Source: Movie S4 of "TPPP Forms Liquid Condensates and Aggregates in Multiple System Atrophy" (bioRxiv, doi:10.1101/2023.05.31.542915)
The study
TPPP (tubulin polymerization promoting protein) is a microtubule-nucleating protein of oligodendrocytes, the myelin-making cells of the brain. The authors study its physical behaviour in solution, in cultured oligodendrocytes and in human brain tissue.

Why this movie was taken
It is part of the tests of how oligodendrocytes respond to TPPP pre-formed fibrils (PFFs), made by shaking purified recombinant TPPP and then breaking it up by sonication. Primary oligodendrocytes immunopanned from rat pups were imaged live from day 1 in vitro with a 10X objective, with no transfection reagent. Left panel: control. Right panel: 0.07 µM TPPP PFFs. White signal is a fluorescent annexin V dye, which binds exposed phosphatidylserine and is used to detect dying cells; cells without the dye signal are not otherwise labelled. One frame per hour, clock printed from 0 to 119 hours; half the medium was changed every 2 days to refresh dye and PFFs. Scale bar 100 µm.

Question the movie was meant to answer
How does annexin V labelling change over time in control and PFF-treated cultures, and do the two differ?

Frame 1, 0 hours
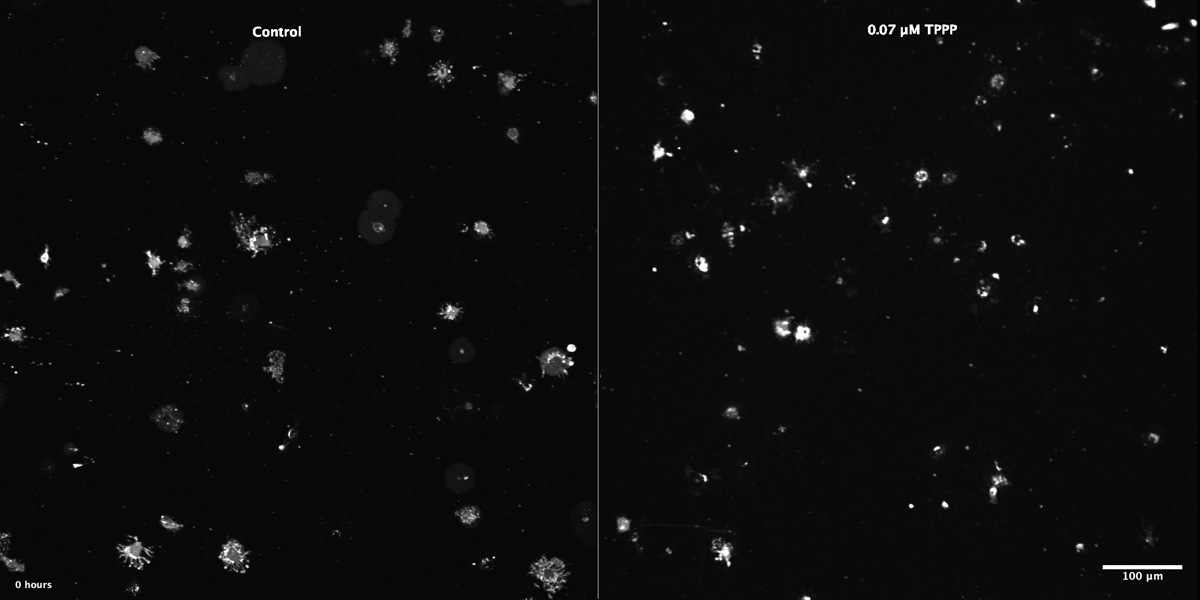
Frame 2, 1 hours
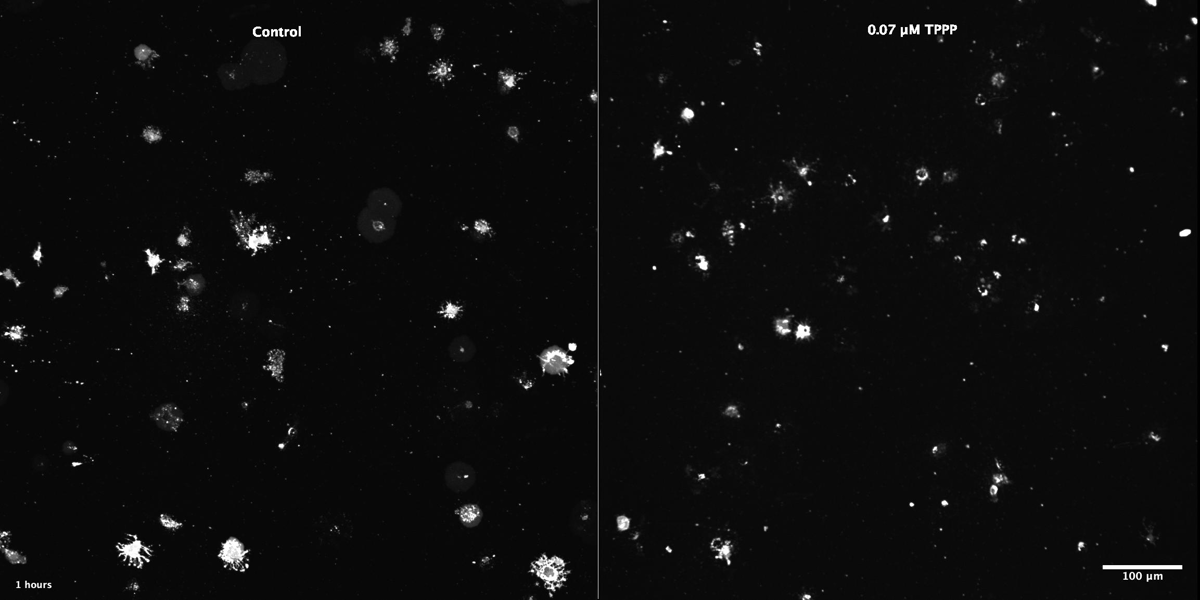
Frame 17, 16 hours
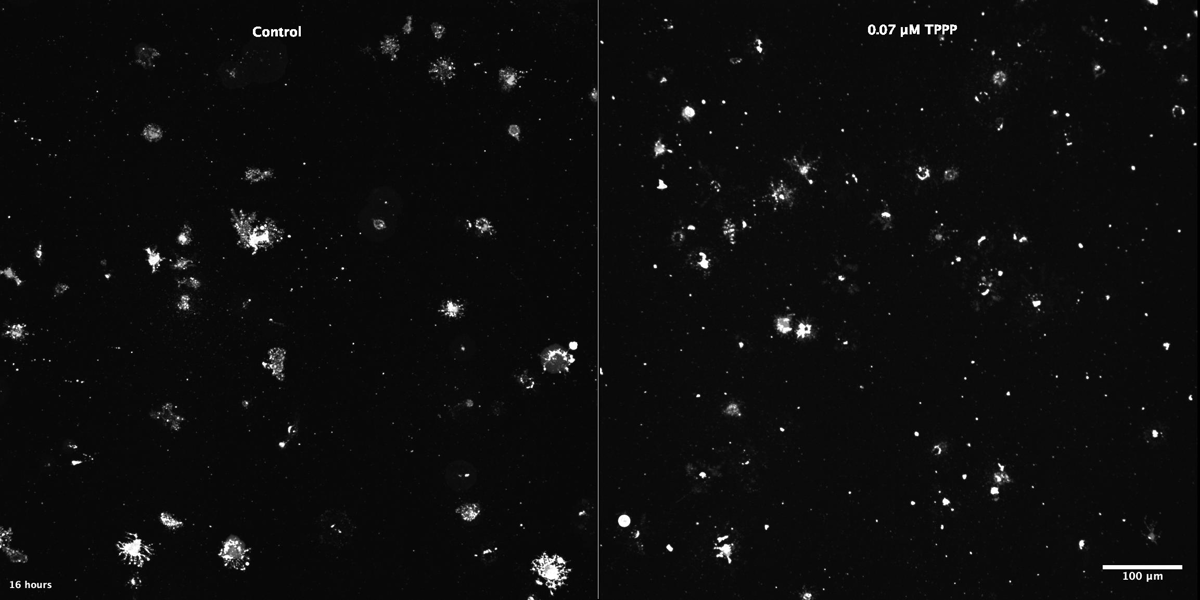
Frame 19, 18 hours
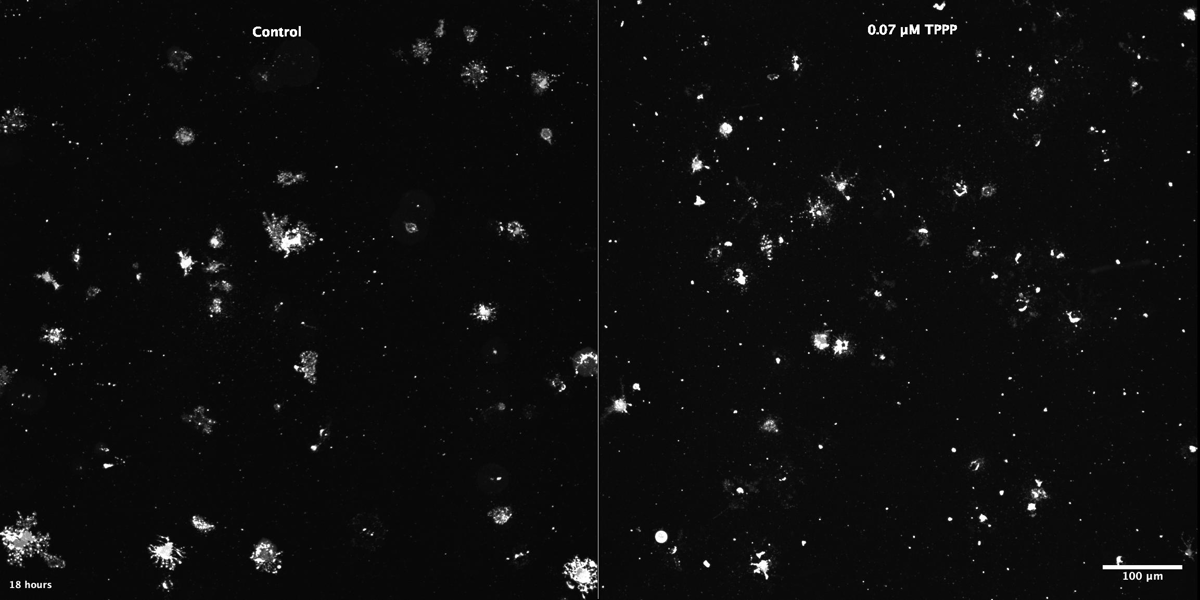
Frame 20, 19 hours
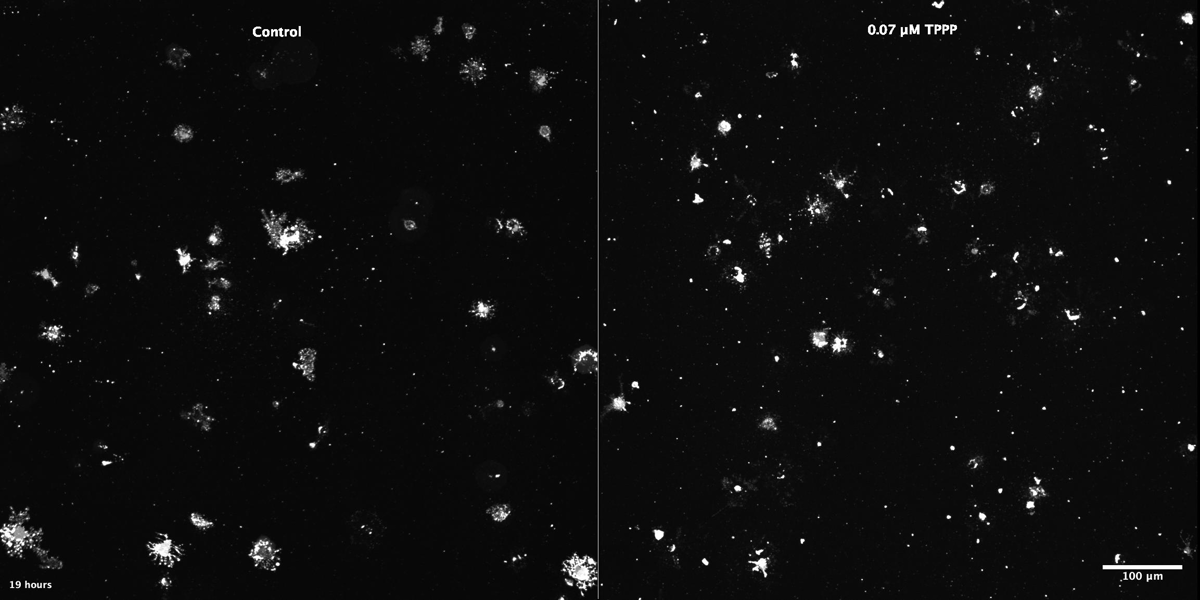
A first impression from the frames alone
Phosphatidylserine label stays confined to one side of the cell body for many hours. Seen: spots and crescents keep an open, one-sided form for many hours to days, and extend slowly as arcs. Established: lipids in a continuous plasma membrane normally diffuse around a cell body in seconds to minutes, so global scrambling should not leave a sharp crescent for a day. Inference: something confines the label. Candidates are an annexin V lattice that immobilises lipid, a bleb or compartment separated by a barrier, local exposure balanced by flippase retrieval, or a foreign cap (neighbour debris, or a fibril clump in the PFF well). Control crescents mean fibrils are not required.

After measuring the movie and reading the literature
Cell-death dye marks one side for a day
In one film of cultured oligodendrocytes, 38 of 40 cells that later filled with a death-detecting dye had dye on only part of their edge for at least 12 hours beforehand, with or without TPPP fibrils, but what keeps the dye on one part, and whether it sits on the cell's own membrane, was not tested.

First, the limits. The movie has one dye, one field per condition and about 1.3 µm pixels, so it cannot show whose membrane is labelled or what holds the label in place.

The crescents are real and long-lived. After stage jumps were removed, I found all somata that newly filled with label, without choosing crescents. In 38 of 40 (6/6 control, 32/34 PFF) the edge was partly labelled for at least 12 h before filling, against 7% and 15% of random positions; none of the 40 was unlabelled 12 h before. Random positions are mostly cell-free, so this null is weak, but 34 of 35 isolated somata give the same answer. In 15 hand-picked ring-forming cells the partial stage lasted 21-58 h, a minimum because 14 were labelled by 2 h. The named crescent stayed open for 58 h, and the filled spheres beside it had been a crescent and a spot.

They are not blurred rings in general: arcs are 3.3-6.6 µm wide against 3.0 µm for puncta, although one cell of seven had a broad edge. The label is not always fixed either: 5 of 15 patches moved, lengthened or were weak. Closure to a full ring took 3-15 h; 8 of 15 took 6 h or less. Some look abrupt, but there is no clean split into slow and fast cells.

Lipids should mix around a soma in minutes (established), and an annexin lattice still allowed about 0.4 µm2/s in bilayers. Confinement is therefore a fair inference, its mechanism untested. Debris or blebs stuck to an intact cell (about 45%) fits off-cell puncta and sites that never change. Local exposure of the cell's own PS (about 40%) fits arcs that grow along the outline (3/15) and prior label at all 40 filled somata. Fibrils are not required, as the control cells show.

A patch does not commit a cell: by the end only 2/48 control and 21/83 PFF sites had filled. The difference is exploratory, since sites include debris and remnants.

The paper counts annexin structures (Fig. 6E) and shows day 0 and day 5 stills; in the passages, Fig. 6 and Fig. S6 that I read, nothing describes this sequence. I infer that its count may mix standing patches with dying cells. Patchy annexin on apoptotic cells is known (PMC9287416). What remains new is the day-long duration and the order in single oligodendrocytes. A membrane dye, a viability dye and a second PS probe would decide.

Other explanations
1. Local exposure of the cell's own PS, confined by limited scrambling with flippase retrieval, a barrier or an attached bleb (about 40%). For: arc growth in 3/15; radius match in 13/15; 0/40 somata without prior label. Against: 1.27 µm pixels cannot separate a thin cap from the membrane; most sites did not fill (46/48 control, 62/83 PFF); random positions are mostly cell-free, so that comparison is a weak null.
2. Annexin V lattice alone immobilising PS (about 7% as sole cause). For: dye always present. Against: a lattice lowered lipid diffusion in bilayers from 2.6 to 0.4 µm2/s, which by my arithmetic still mixes a soma in minutes.
3. Fibril clump as the general cap (about 3%). Against: 6/6 control filled somata show it without fibrils (images). A contribution in some PFF cells is untested.
4. Uniform ring out of focus or tilted (about 3%). Against: arcs near the width of puncta in the same image; dark sector near background in most cells. No z-stack. P6's broad edge (13.9 µm) would be compatible.
5. Drift, repeated frames or neighbours counted as edge label (about 2%). Against: jumps measured; 34/35 isolated somata still show it.

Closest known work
Nearest: PMC9287416 (passages read). Annexin V and a PIP probe bind apoptotic cells with similar patchy distributions, with PIP label as large blebs or small patches. Same: partial, patchy surface label. Differs: drug-treated Jurkat and other lines; the passages read follow no patch for a day to ring closure. What is left as new: duration and order in single oligodendrocytes.
PMC8448818 (passages read): PS-positive rims on axonal blebs of about 3.5 µm over 2 h in ionophore-treated retinal ganglion cells. Differs in site and time scale.
PMC13392023 (passages read): PS hotspots on neuronal dendrites with minimal diffuse signal. Differs in cell type and site; later than the preprint.
PMC6957514 (passages read): annexin V lattice slows bilayer lipids to about 15%. Mechanism only.
PMC5261025 (opened, words searched for not found): live annexin V kinetics method.
PMC13344984 and PMC10113483 (openings only): synaptic PS exposure; PS exposure in necrosis.

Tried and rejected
Artefact tests: drift and stage jumps, defocus by arc width, neighbours by isolation, threshold choice, fibril cap as a requirement. Narrowed: a sharp switch, because closure runs 3-15 h with 7/15 at 8 h or more; stationary patches, because 5/15 move, lengthen or are weak; patch as a sign of coming death, because 46/48 control and 62/83 PFF sites did not fill. Radial offset could not separate a foreign cap from own membrane. Patch brightness over time was not used because the display saturates. Failed steps: two crops missed their targets, one cell position was wrong and later corrected, one timing script crashed. Ten literature searches gave no report of day-long crescents, in an index limited to titles and abstracts.

